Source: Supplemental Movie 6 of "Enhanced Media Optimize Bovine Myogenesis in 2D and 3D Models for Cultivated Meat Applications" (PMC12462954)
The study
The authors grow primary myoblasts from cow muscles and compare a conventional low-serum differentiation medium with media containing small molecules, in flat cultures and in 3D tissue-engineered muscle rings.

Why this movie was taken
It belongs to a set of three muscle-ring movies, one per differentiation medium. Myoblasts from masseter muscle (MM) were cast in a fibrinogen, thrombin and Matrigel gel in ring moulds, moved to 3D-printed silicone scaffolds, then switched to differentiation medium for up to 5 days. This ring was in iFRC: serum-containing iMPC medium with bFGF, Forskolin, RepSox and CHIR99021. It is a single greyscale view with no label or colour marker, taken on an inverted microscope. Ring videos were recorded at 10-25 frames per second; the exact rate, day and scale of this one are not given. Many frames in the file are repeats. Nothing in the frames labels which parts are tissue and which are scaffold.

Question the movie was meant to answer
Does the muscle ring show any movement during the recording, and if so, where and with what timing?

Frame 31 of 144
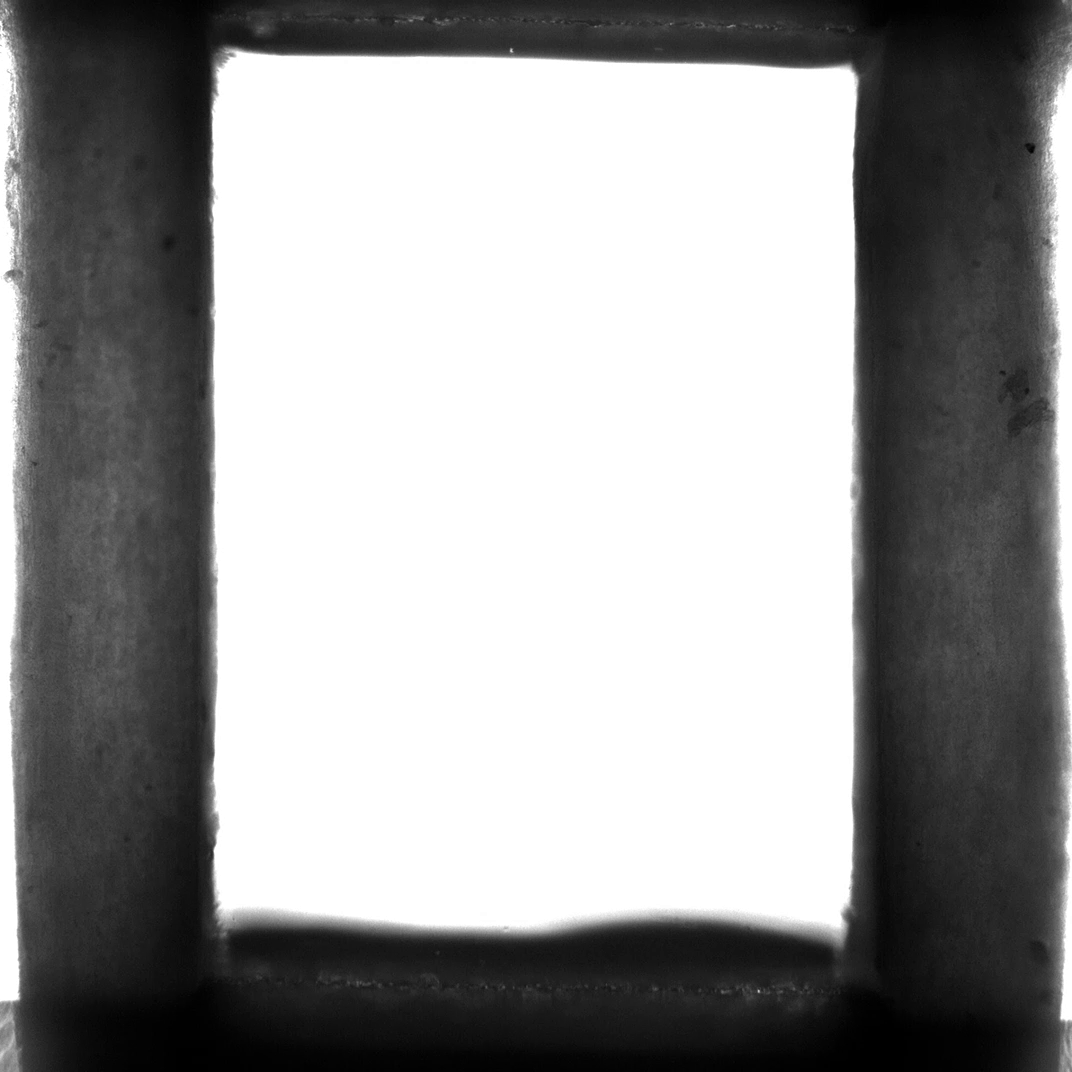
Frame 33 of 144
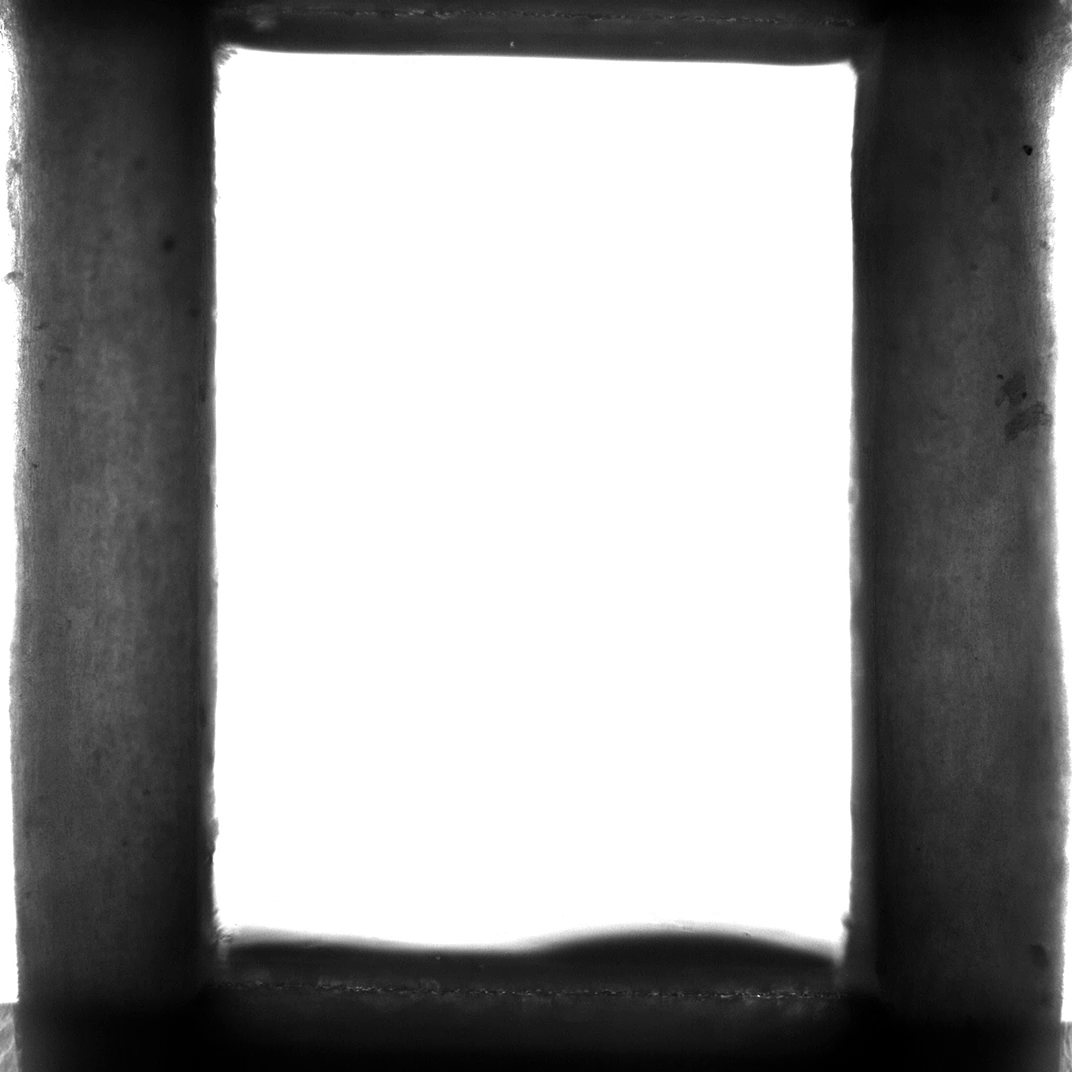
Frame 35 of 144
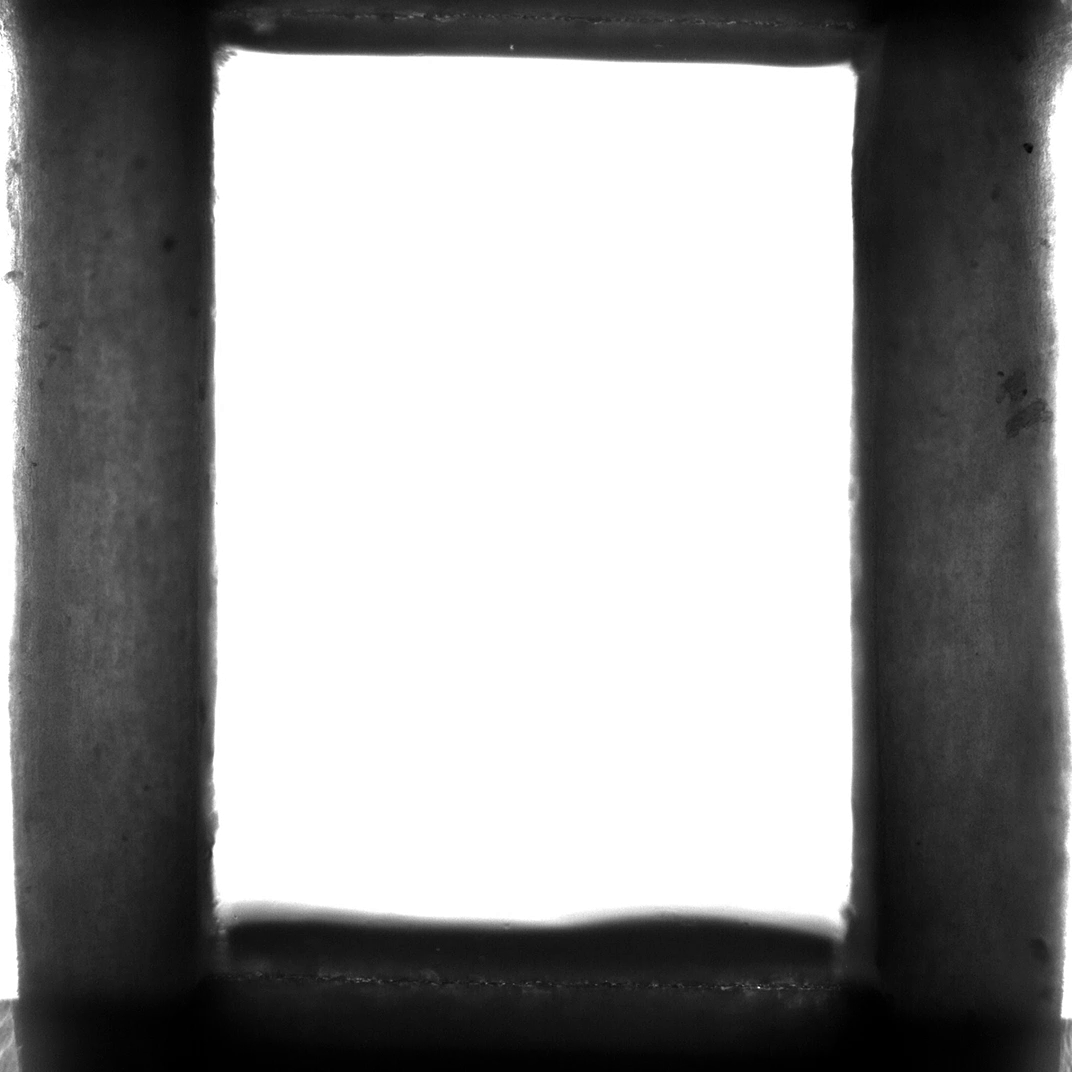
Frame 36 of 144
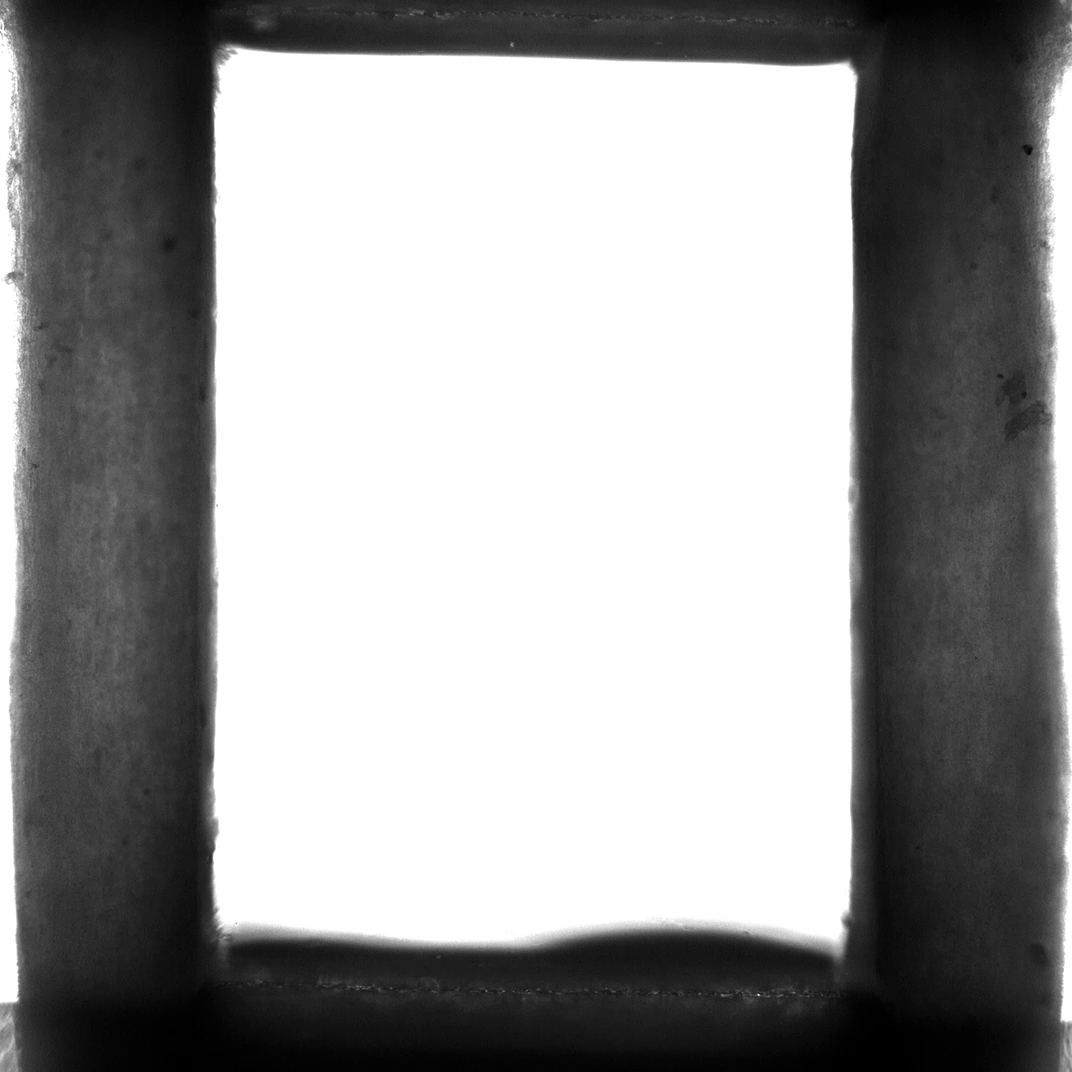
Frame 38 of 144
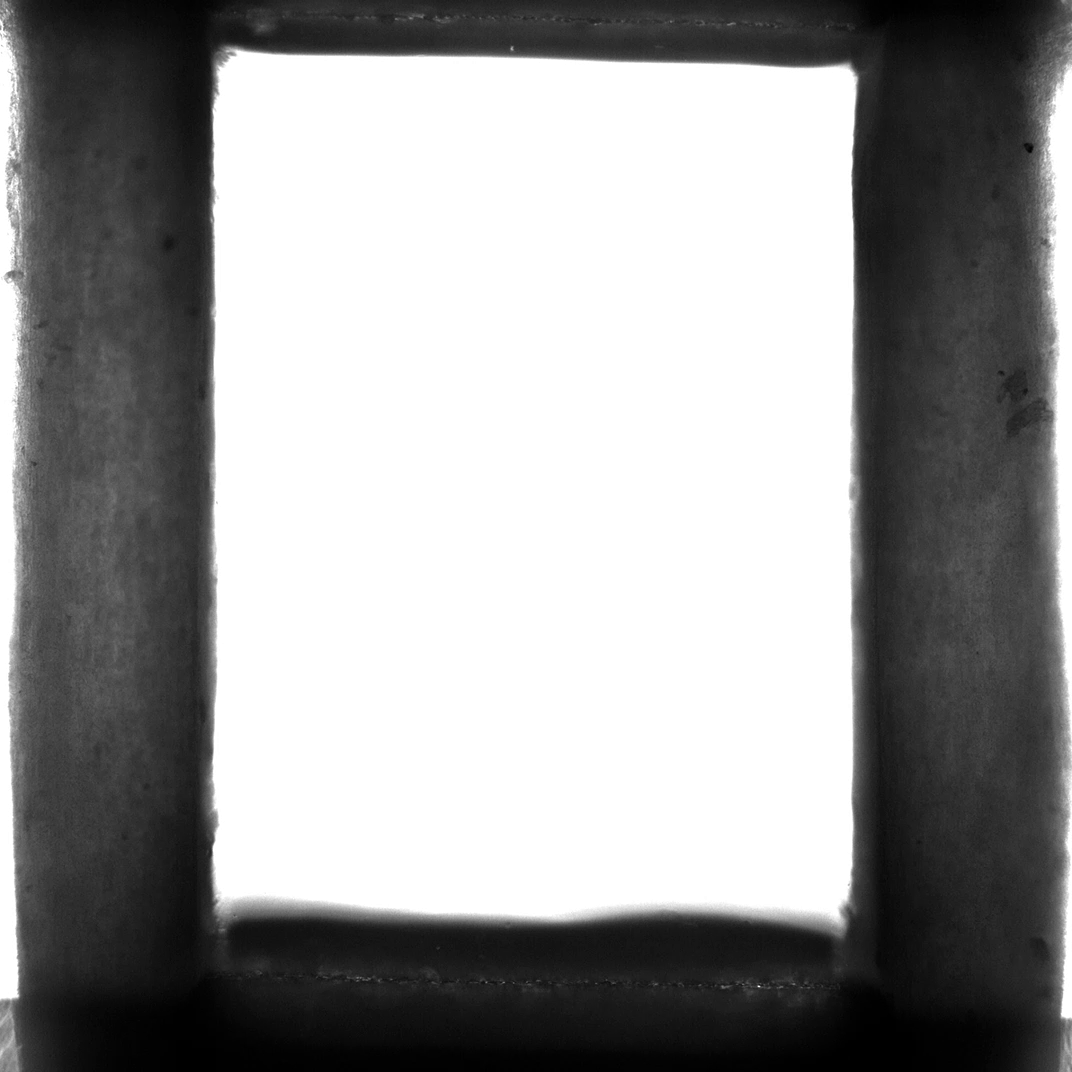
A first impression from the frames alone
The twitches look all-or-none and involve both arms together, as if the ring were one excitable unit. Seen in frames: near the best-sampled peaks (1, 35, 38, 44, 50) the lower anchor's inner edge reaches almost the same inward position. Both arms stay straight, and the notes record marks in both arms shifting together. No clearly graded or one-armed twitch appears. Established: mature skeletal fibres are not normally joined by gap junctions, whereas myoblasts and young myotubes can express connexins. A nerve-free ring of independent fibres would be expected to twitch unevenly. Inference: the tissue may be electrically coupled, one dominant set of myotubes may always fire, neighbours may be recruited mechanically, or an unrecorded field pulse may drive everything. Passive dragging of one arm by the other is less likely, because neither arm visibly buckles, but it is not excluded.

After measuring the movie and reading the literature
Lab-grown beef ring twitches whole, nearly constant size
In one nerve-free cow-muscle ring, all 20 twitches that could be measured were close to the same size and moved both arms, although the arms began some twitches differently; a second ring showed one possible half-size twitch, and the film cannot tell whether the cells are electrically joined.

The tests that would show electrical coupling (calcium imaging, gap-junction block, cutting one arm) cannot be run on this film, and a size test in the second contractile ring gave a possible exception. The claim is therefore narrow.

Muscle without nerves is expected to twitch untidily, because mature fibres are generally not electrically joined (established knowledge). In this one cow-muscle ring, however, twitches look uniform. The movie catches each twitch in only two to four frames, so raw peaks mislead: they range from 5.4 to 11.0 px over 23 rises. When phase and size are fitted for each twitch, the 20 of 23 with usable timing have size 1.00 with SD 0.03. The same fit recovered artificial grading and single twitches shrunk to 0.8-0.4. Fitted arm by arm, size varies by 4-5% and the left/right ratio stays within 0.90-1.06. The arms move together (r=0.99 at their ends).

Twitch beginnings are less uniform. In frames just after onset, the right arm swings outward in 34, 37, 43, 59 and 94 but inward in 63, 90, 105 and 125; the left arm's upper part is ahead in eight of nine, narrowly behind in 59. In frame 37 the right arm's step is less than half of the left's. Both arms lie in the same image rows, so camera row timing does not explain this. It probably does explain why the top always moves first in both rings (inference).

The second contractile ring only partly agrees. Its arms are correlated (r=0.93) and 23 of 25 twitches fit at 0.89-1.06, but one fits at 0.53 in both arms and another fits badly at 1.39. Duplicate frames surround the small one, so a lost frame may be to blame. The Conv.Diff. ring is still.

The best reading is that in this ring each twitch recruits a near-constant amount of tissue in both arms, with local timing that varies. Varied onsets and irregular intervals speak against a field pulse. A dominant myotube set, or recruitment by stretch, remains possible. One paper opened states that connexin 43 is lost as myotubes form, which speaks against the simplest coupling.

The source paper reports contractility and plots one velocity trace per ring (Figure 6d, S7b); the day 5 iFRC trace probably is this movie. I found no analysis there of arms, twitch size or coupling. Spontaneous twitching of nerve-free human constructs is known. What is left as new is the measured constancy, arm comparison and varied onset in one bovine ring.

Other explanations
These overlap, so the figures need not sum to 100%. (a) One dominant set of myotubes always fires and the rest is passive: for, constant size and left-first onset in 8 of 9; against, varied sideways bowing. About 25%. (b) Stretch recruits neighbours: fits varied onsets, but must cross both arms in under a frame with 3% constancy. About 15%. (c) Unrecorded field pulse: for, constant size; against, irregular intervals (2.1-23 frames), varied onsets, and no ring stimulation in the passages read; no log was seen. About 5%. (d) Independent fibres firing together by chance: contradicted by 3% constancy. <3%. (e) One arm active and the other dragged: displacement at peak cannot exclude it, since the anchor links the arms; onset motion in both arms makes it unlikely. About 12%. (f) Artefact: undersampling explains unequal raw peaks, and camera readout probably (about 85%) explains top-before-bottom order; neither explains left-right differences in the same rows. Stage shift is out, because top and bottom anchors move in opposite directions.

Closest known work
Nearest: PMC4337710 (opened): human fibrin-gel myobundles begin spontaneous twitching 3-5 days into differentiation. Same: nerve-free 3D construct, spontaneous twitching. Left as new: bovine ring, phase-corrected twitch-size constancy, two arms compared, varied onset. Others: PMC5760720 (opened): human stem-cell bundles contract spontaneously; same differences. PMC10996461 (opened): bovine ESC-derived muscle with spontaneous calcium pulses blocked by curare; neurons are present. PMC7925560 (opened, a check, no word match; abstract): bovine 3D muscle contracting to electrical stimulation. PMC1513252 (opened): states that connexin 43 is lost as myotubes form, which speaks against simple connexin-43 coupling. PMC12462954 is the source.

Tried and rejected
Unequal raw peaks as graded twitches: removed by phase fitting. Frames 134-137 as small twitches: mid-arm/anchor ratio matches the falling phase, with duplicates around them; not fitted. Top-before-bottom onset as a contraction wave: same direction in both rings, stiff top anchor fully displaced while the bottom one is at rest. Right-arm bow direction set by the preceding interval: 34, 37, 43 and 94 (3.1-3.9 frames) go outward, but 105 (3.5) and 127 (2.1) break the rule. Strict all-or-none behaviour in both rings: not upheld, because of Movie 5 twitch 34. 'Either arm can lead' as a firm result: withdrawn, 8 of 9 onsets are left-first.

